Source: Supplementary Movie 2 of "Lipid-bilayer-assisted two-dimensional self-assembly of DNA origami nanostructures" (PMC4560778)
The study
The authors place flat DNA origami units, folded from M13mp18 viral DNA and staple strands, on a mica-supported bilayer of the zwitterionic lipid DOPC. They use high-speed atomic force microscopy (AFM) to study how the units behave and arrange there. The system is cell-free.

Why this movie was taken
It is part of the direct observation of cross-shaped units whose four arms have blunt ends, designed so that units can connect by stacking. Units adhere to the bilayer through magnesium ions (standard buffer: 20 mM Tris-HCl pH 7.6, 10 mM MgCl2, 1 mM EDTA). There is no fluorescent marker: this is a single-panel AFM height image in which brighter means higher; the crosses and the lattices they form stand above the darker bilayer. One frame every 5 s, with the clock at top right running from 0 to 115 s. Field 2000 × 1500 nm; no scale bar.

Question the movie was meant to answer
How do lattices of cross-shaped units on the bilayer, including their edges and any irregularities inside them, behave over time?

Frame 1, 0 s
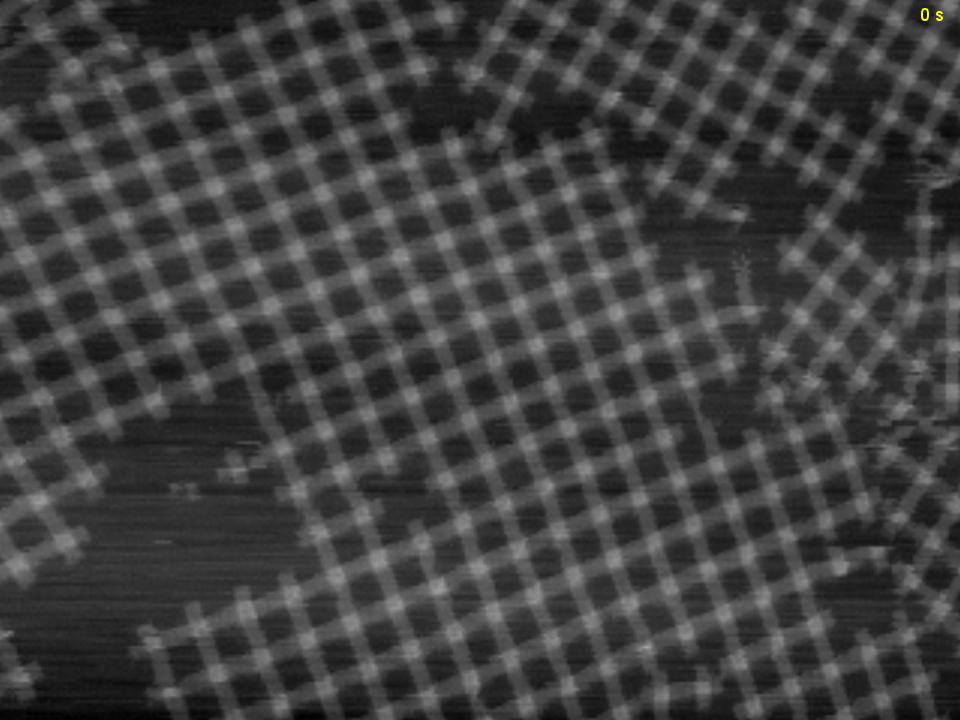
Each cross is a folded DNA origami unit, held to the fluid DOPC bilayer by magnesium ions that bridge DNA phosphates and lipid headgroups. From other work, this attachment is weak enough for units to slide sideways while staying on the membrane (PMC9853508). When two arms meet end to end, their blunt helices can stack, a non-covalent contact that forms and breaks without enzymes or fuel. A unit bonded on four sides should be held far more firmly than one at an edge, so the movie can test whether units exchange at borders and whether gaps heal.

Assembly is already well advanced: most units sit in a square lattice with repeats of roughly 90–100 nm, each bright node probably being the raised centre of a cross where its arms overlap. The lattice is not one crystal. A patch on the upper right lies at a different angle, suggesting separate nucleation, and bare membrane with poorly ordered units lies between the two. At far right a small fragment, regular inside but with one axis turned about 12° from the tilted patch, hangs from it by a narrow chain. Missing units leave gaps inside the main lattice, and a large bay opens on its left, lined by crosses with unbonded arms. Within the bay, broken, streaked fragments are probably loosely held units moving during the scan; the seemingly empty bilayer may hold others too fast to resolve.

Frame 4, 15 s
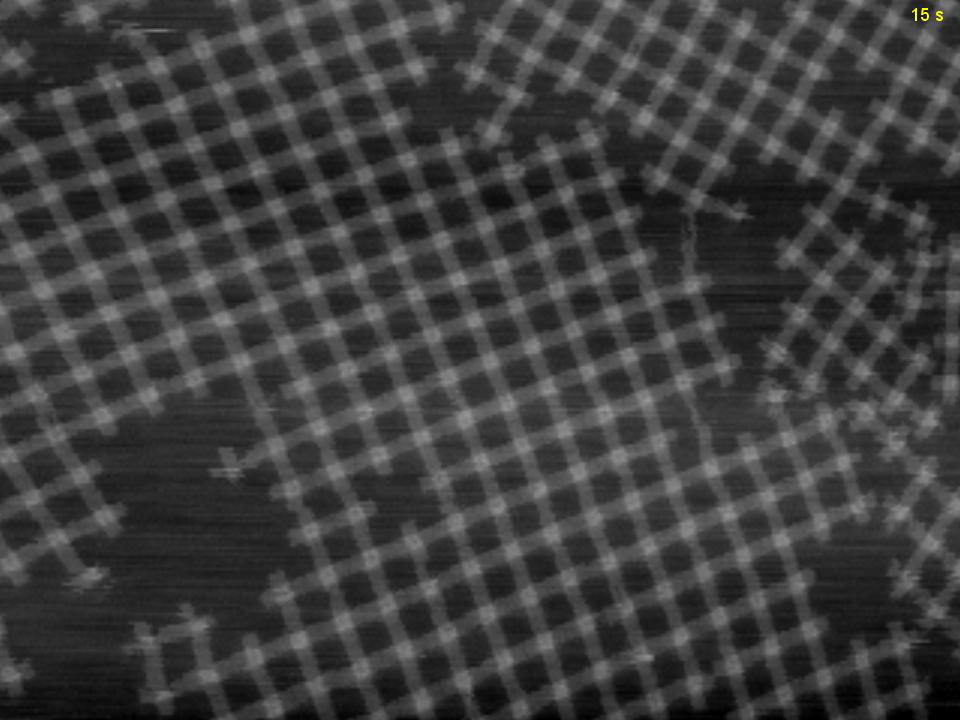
Units are now exchanging at the lattice borders while the interior barely changes, as expected if stability rises with the number of stacked arms. The left shore of the bay shows the contrast. A cross hanging there by one arm stays streaked from 5 to 15 s, while one that arrives between 10 and 15 s in the notch beside it, touching two neighbours, is sharp at once. The loose cross on the opposite shore is joined by one arm to the end of a row but still smears at its free side. At far right, two crosses extend the edge of the tilted patch by 10 s.

A split link now bridges the main lattice and the tilted patch. At 0–5 s a ragged strand rose from a cross at the main lattice's edge; by 10 s that cross is displaced and a ragged end hangs below the patch; by 15 s the cross is gone and a split strand spans the gap nearby. It is probably a malformed unit that rebonded.

Loss happens as well. A cross at the lower-right edge is gone by 5 s, one on the bay's lower shore leaves a notch by 15 s after streaking at 10 s, and several poorly ordered units at the upper left have left. No intact cross is seen travelling, so the dark bilayer probably carries a fast mobile pool; crosses with tailed ends imaged at one frame per second in this study also show only as streaks. The interior vacancies remain unfilled, and the thin strands crossing them persist.

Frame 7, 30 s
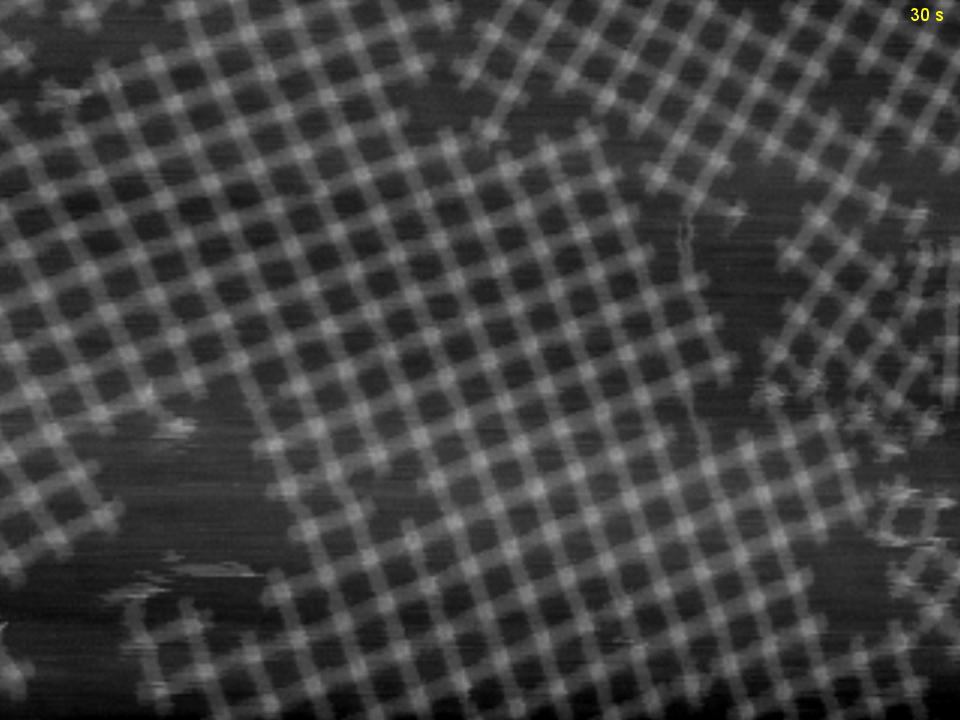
The lattices are turning over at their rims while the fully bonded core holds. On the bay's left shore, the cross that hung by one arm smears and pulls away by 25 s and is gone by 30 s, so docking through a single arm was reversible; its neighbour with two contacts stays. The loose one-arm cross opposite also goes, exposing the end cross of the row it hung from. That end cross, already a regular node and bonded inward, is left with a free arm facing the bay and does not follow. The same rule therefore holds on both shores: the unit with one contact leaves and the better bonded one behind it remains.

New streaks on the bay's upper and lower shores suggest units that bind briefly or swing on few contacts. The upper-left corner cross loosens by 20 s. Between 25 and 30 s, the chain joining poorly ordered units at far right breaks up, probably because misaligned arms stack poorly, and a small smeared ring of crosses appears below the break. The thin link between the main lattice and tilted patch persists and still looks split, perhaps splayed helices. The interior vacancy beside the bay remains.

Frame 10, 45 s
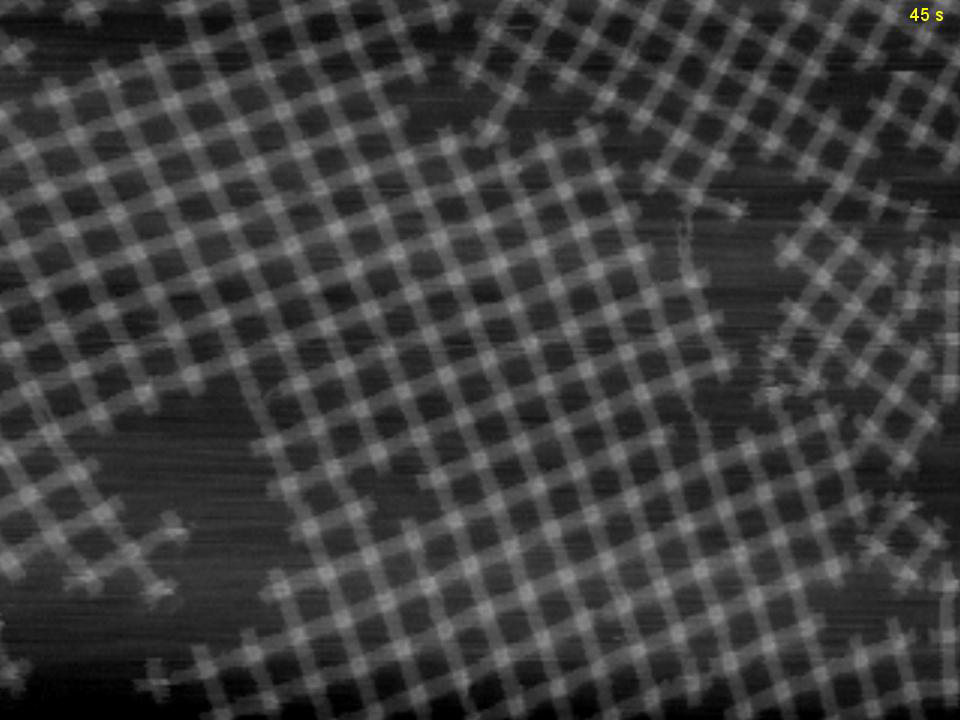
Units are being redistributed between facing rims of the bay: the lower shore's small protrusion comes apart while the left shore grows outward. The protrusion is down to one cross and streaks by 35 s, and that cross has gone by 40 s. Over the same period the left lobe adds two crosses, then a third, and a fourth, still smeared, docks by 45 s. Some may have crossed the gap directly, but unlabelled units cannot be told apart, so exchange through the mobile pool fits equally well. Each arrival creates new docking sites beside it, which probably favours further growth there.

The loose cross on the bay's upper shore detaches, while the one at the upper-left corner sharpens as it rebonds. The main lattice's lower-right edge gains a cross. At far right, the ragged tip of the fragment hanging from the tilted patch becomes a regular square that also touches the main lattice, and a four-unit ring below it changes orientation, by rotating or reassembling. Reversible stacking probably lets misaligned contacts be corrected. The interior vacancy and split link persist.

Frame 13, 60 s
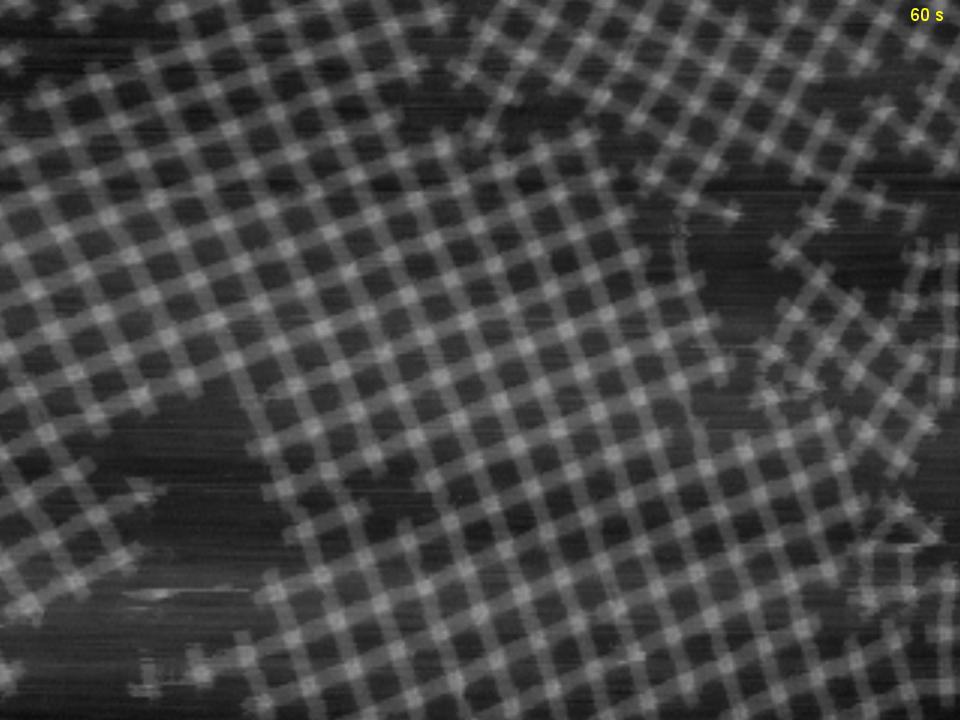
The lattice rims show how strongly the number of stacked arms controls a unit's stay. On the bay's left lobe, the two outermost crosses, each held by one arm, are lost: one has gone by 50 s, leaving a streak, and the other smears and leaves by 55 s. The neighbour they hung from, bonded inward through two arms, stays sharp. So the growth I suggested would be self-reinforcing is easily reversed until a unit gains a second contact. By 60 s new crosses, still smeared, dock one repeat further back and at the lobe's lower edge. Long streaks in the open bay probably come from units crossing during the scan.

At far right, crosses drop out by 55 s where the tilted patch joins the misoriented fragment, thinning that junction to a narrow, kinked chain. The fragment itself does not move measurably. The ring below blurs, re-forms, then rearranges by 60 s, so its contacts remain labile. The interior vacancy beside the bay persists, perhaps because free units rarely reach enclosed sites.

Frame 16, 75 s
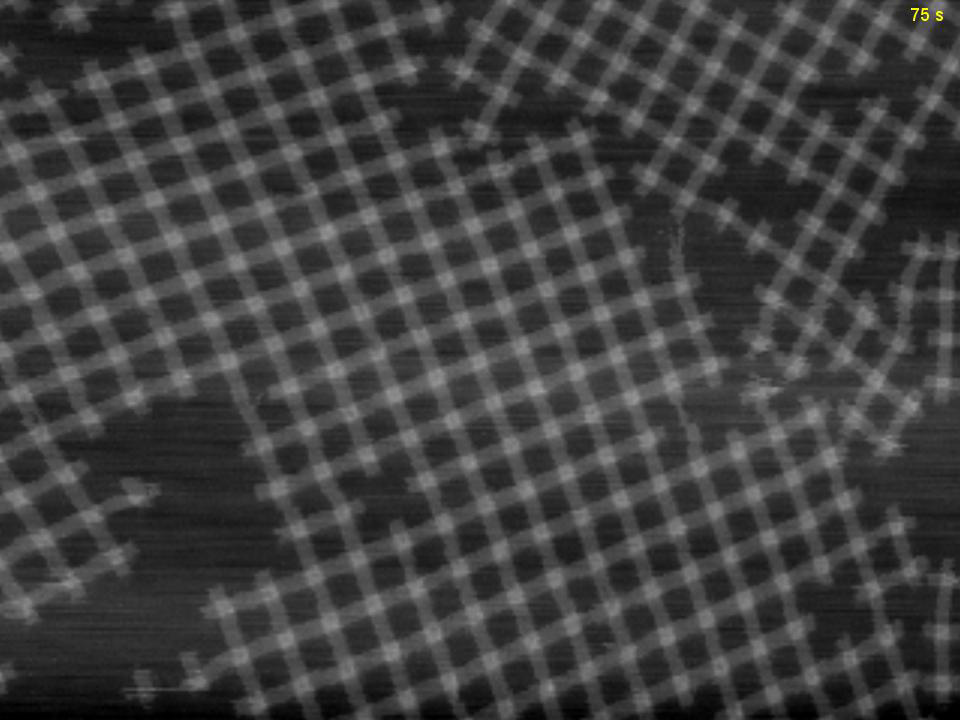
The misoriented fragment at far right is being pulled into register with the tilted patch, the clearest case yet of a mismatched boundary correcting itself. At 65 s a kinked single-file chain still joins them, while two crosses beside it smear and leave. By 70 s the patch has grown a straight strip two crosses wide, ending just short of the fragment; by 75 s strip and fragment are continuous. The kink's cross is pushed aside and becomes part of a second row, closing a loop around bare membrane. The fragment moves as a raft: all its crosses can be followed as it shifts about 15 nm per frame toward the patch and turns by about 3°, while the interior of the main lattice stays still. Its two axes are not yet fully aligned with the patch. Its link to the main lattice weakens meanwhile, perhaps because both alignments cannot be satisfied.

The labile ring below shows the same correction on a smaller scale. At 65 s a skewed ring of four crosses hangs from the main lattice by one corner, and by 70 s four crosses stand there in register. The ring probably swung into line, since each new position lies within half a repeat of an old one. The bay's lower shore gains a cross. The interior vacancy and split link remain.

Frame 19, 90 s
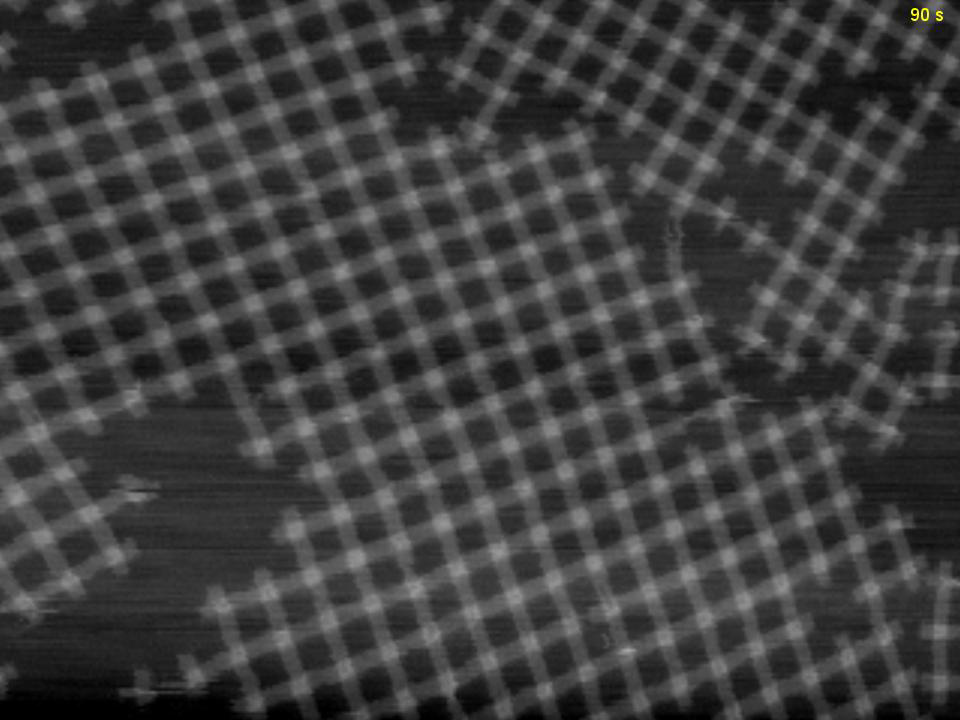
The main lattice has now repaired its long-lived vacancy, just inside the bay's right shore. The wall between vacancy and bay loosens first: at 80 s its crosses are all still in place, but the outer one has let go of the neighbour above it, and a brief streak crosses the wall there. By 85 s that outer cross, which had three neighbours, has gone and a smeared unit sits in the vacancy; by 90 s the unit is a regular node bonded on four sides. The flaw has in effect moved to the edge, trading a three-bond site for a four-bond one. The timing fits my guess that free units rarely reach enclosed sites, though the filler may have come from the solution, or wall units may have shifted inward within one frame.

At the cleft facing the tilted patch, a smearing cross hanging from the lower rim disappears, and one docks a site further in by 90 s, touching both sides. The strand spanning the gap lengthwise breaks by 85 s; a thin link now runs across it, perhaps a defective unit rebonded differently, so that gap is bridged rather than healed. The fragment joined to the patch turns a little further by 80 s, then stops, and the split link persists.

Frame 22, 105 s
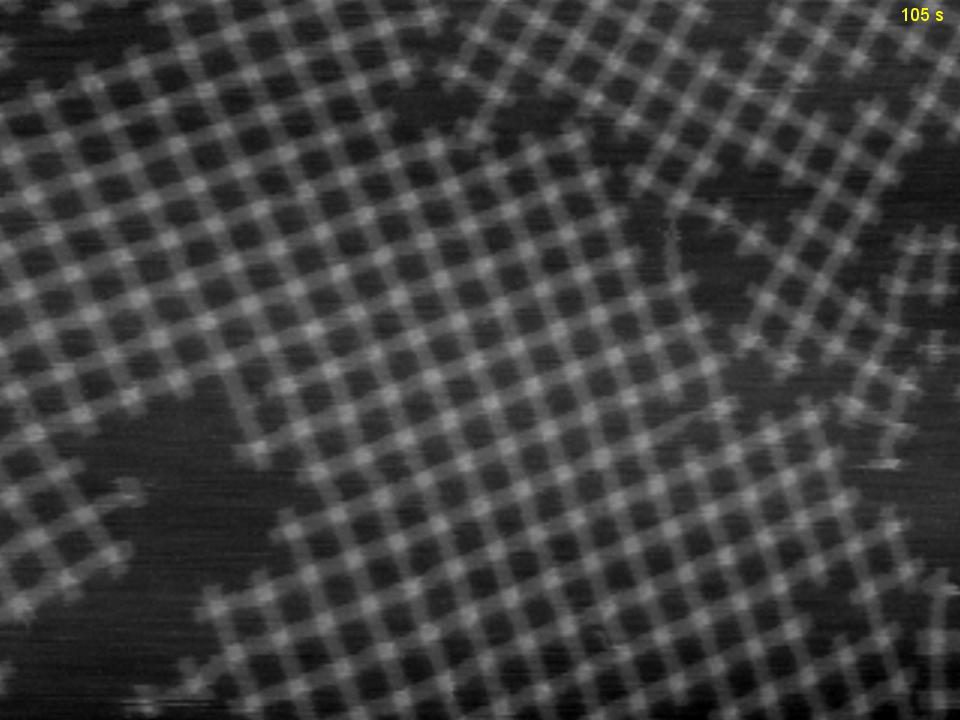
Most of the assembly is now steady, with change concentrated where crosses have few or misaligned contacts. The cross that docked in the cleft by 90 s loses its smear by 95 s and stays in place, consistent with a second contact holding it. The repaired site beside the bay also remains a regular node.

At far right, the raft joined to the tilted patch keeps its attachment and goes on turning slowly, about 2° more into line. Its lower corner loosens at 105 s: the corner cross smears, and a streaked unit now hangs below it, either newly arrived or swinging. Beyond it, a small chain loses a member, leaving one cross apparently alone at 100 and 105 s. It is probably pinned, or tethered outside the field, because unbonded crosses in this study blur into streaks even in faster scans. The tilted patch opens a gap near its upper visible edge, starting with a streaked site at 95 s.

The one-arm cross on the bay's left lobe persists despite smearing, so weak attachment raises the chance of loss without fixing its timing. The split link remains.

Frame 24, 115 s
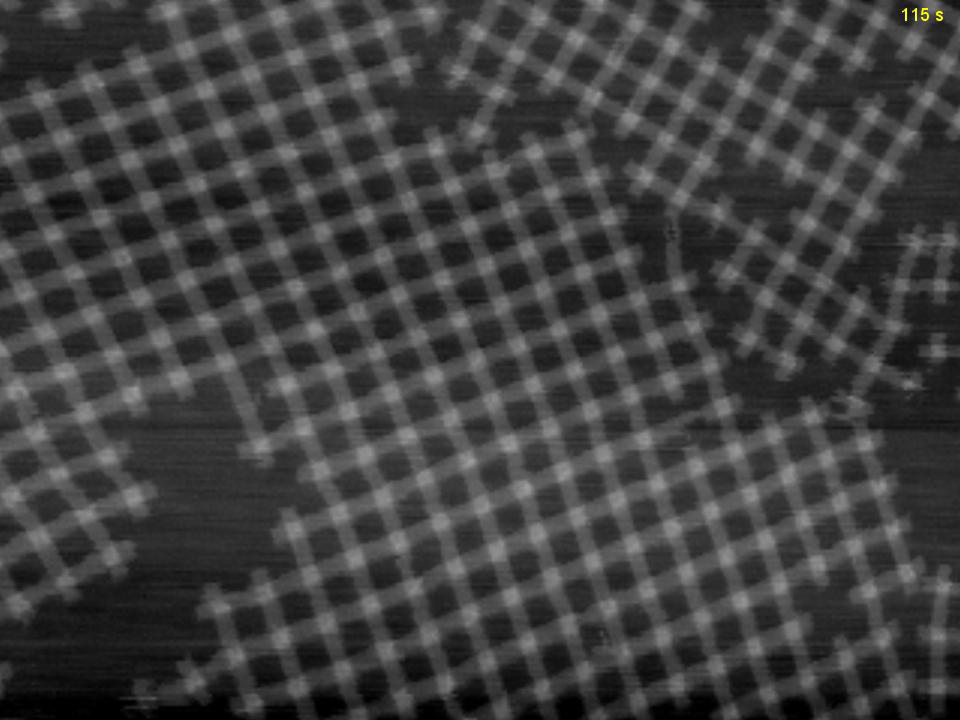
The assembly keeps converting weakly held units into multiply bonded edges. On the bay's left lobe, the one-arm cross still streaks at 110 s while a unit begins docking in the notch beside it; by 115 s that unit joins shore and lobe, and the one-arm cross is sharp. An extra neighbour thus appears to stabilise it.

At far right, the raft's loose corner opens by 110 s into a bent chain, then loses its dangling end. By 115 s the main lattice's adjacent edge has gained two regular crosses. The chain's two dangling units may have swung across and rebonded in register, since the new sites lie less than one repeat away, though the mobile pool could have supplied them. The raft's last cross now smears where it meets this edge, and another cross docks beside the strip.

The lone cross sharpens without visible neighbours, perhaps pinned to the bilayer or tethered outside the field. The split link persists, as do a gap in the tilted patch and a pocket enclosed at the main lattice's lower right, so edges rearrange within seconds while some flaws outlast the movie.

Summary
DNA origami crosses held to a fluid DOPC bilayer, through magnesium by design, join end to end by stacking of their blunt arms. Each bond is reversible, so a unit's hold depends largely on how many neighbours it has. At 0 s a main square lattice and a tilted patch already existed, with bare membrane and poorly ordered units between them and a misoriented fragment hanging from the patch. Over 115 s the fully bonded interior changed little while the rims exchanged units. On the bay's left lobe, crosses docked and left between 5 and 60 s; a one-arm cross sharpened at 115 s as a neighbour docked beside it. The bay's lower protrusion broke up by 40 s. Between 65 and 80 s the fragment shifted and turned as a raft, becoming continuous with the tilted patch by 75 s, while a skewed four-cross ring gave way to four crosses in register with the main lattice by 70 s. Between 80 and 90 s one vacancy filled as its wall lost a shore cross. Later, the main lattice's right edge gained two crosses as the fragment's loose corner came apart. A mobile pool, mostly too fast to resolve, probably supplied many of the other units.

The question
Lattice edges are dynamic, gaining and losing crosses within one or a few 5 s frames, mostly where units have few contacts. The bonded interior is stable, and irregularities can be corrected: the ring is replaced by regular crosses by 70 s, the fragment joins the tilted patch by 75 s, and a vacancy is repaired by 90 s. Repair is incomplete, since a gap in the tilted patch and the split link persist at 115 s. The movie answers the question clearly for edge turnover and partly for repair: it shows that flaws heal but seldom resolves where single units come from. It also cannot exclude that the scanning probe dislodges or moves weakly held units; in other work, high-speed AFM can break even streptavidin–biotin bonds (PMC7496922).

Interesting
1. The fragment kept all its crosses while it moved about 15 nm per frame and turned by about 6° in total toward the tilted patch (65–80 s), then crept further into line. Lattices can therefore merge by moving whole rafts as well as adding single units. Confidence is fairly high for the motion and lower for what drives it, since the scanning probe could contribute. Faster imaging, and varying the scan force, would separate these.

2. One vacancy filled only as its wall to the bay loosened and lost a cross (80–90 s). Healing may be limited by access, with a perimeter of bonded arms blocking incoming crosses. Confidence is low to moderate, from one event with the entry unseen. Counting repairs by vacancy size and distance from the edge, with and without added free units, would test it.

3. A split, thin link joined the two misaligned lattices from 15 to 115 s, outlasting many ordinary edge crosses. A ragged strand had been present on a nearby cross at 0 s, before the bridge formed, which favours a misfolded unit over one splayed by tension; other strands spanning two repeats without a node also look like incomplete crosses. Confidence is low. Higher-resolution imaging, and units with reinforced or deliberately incomplete arms, could distinguish these.

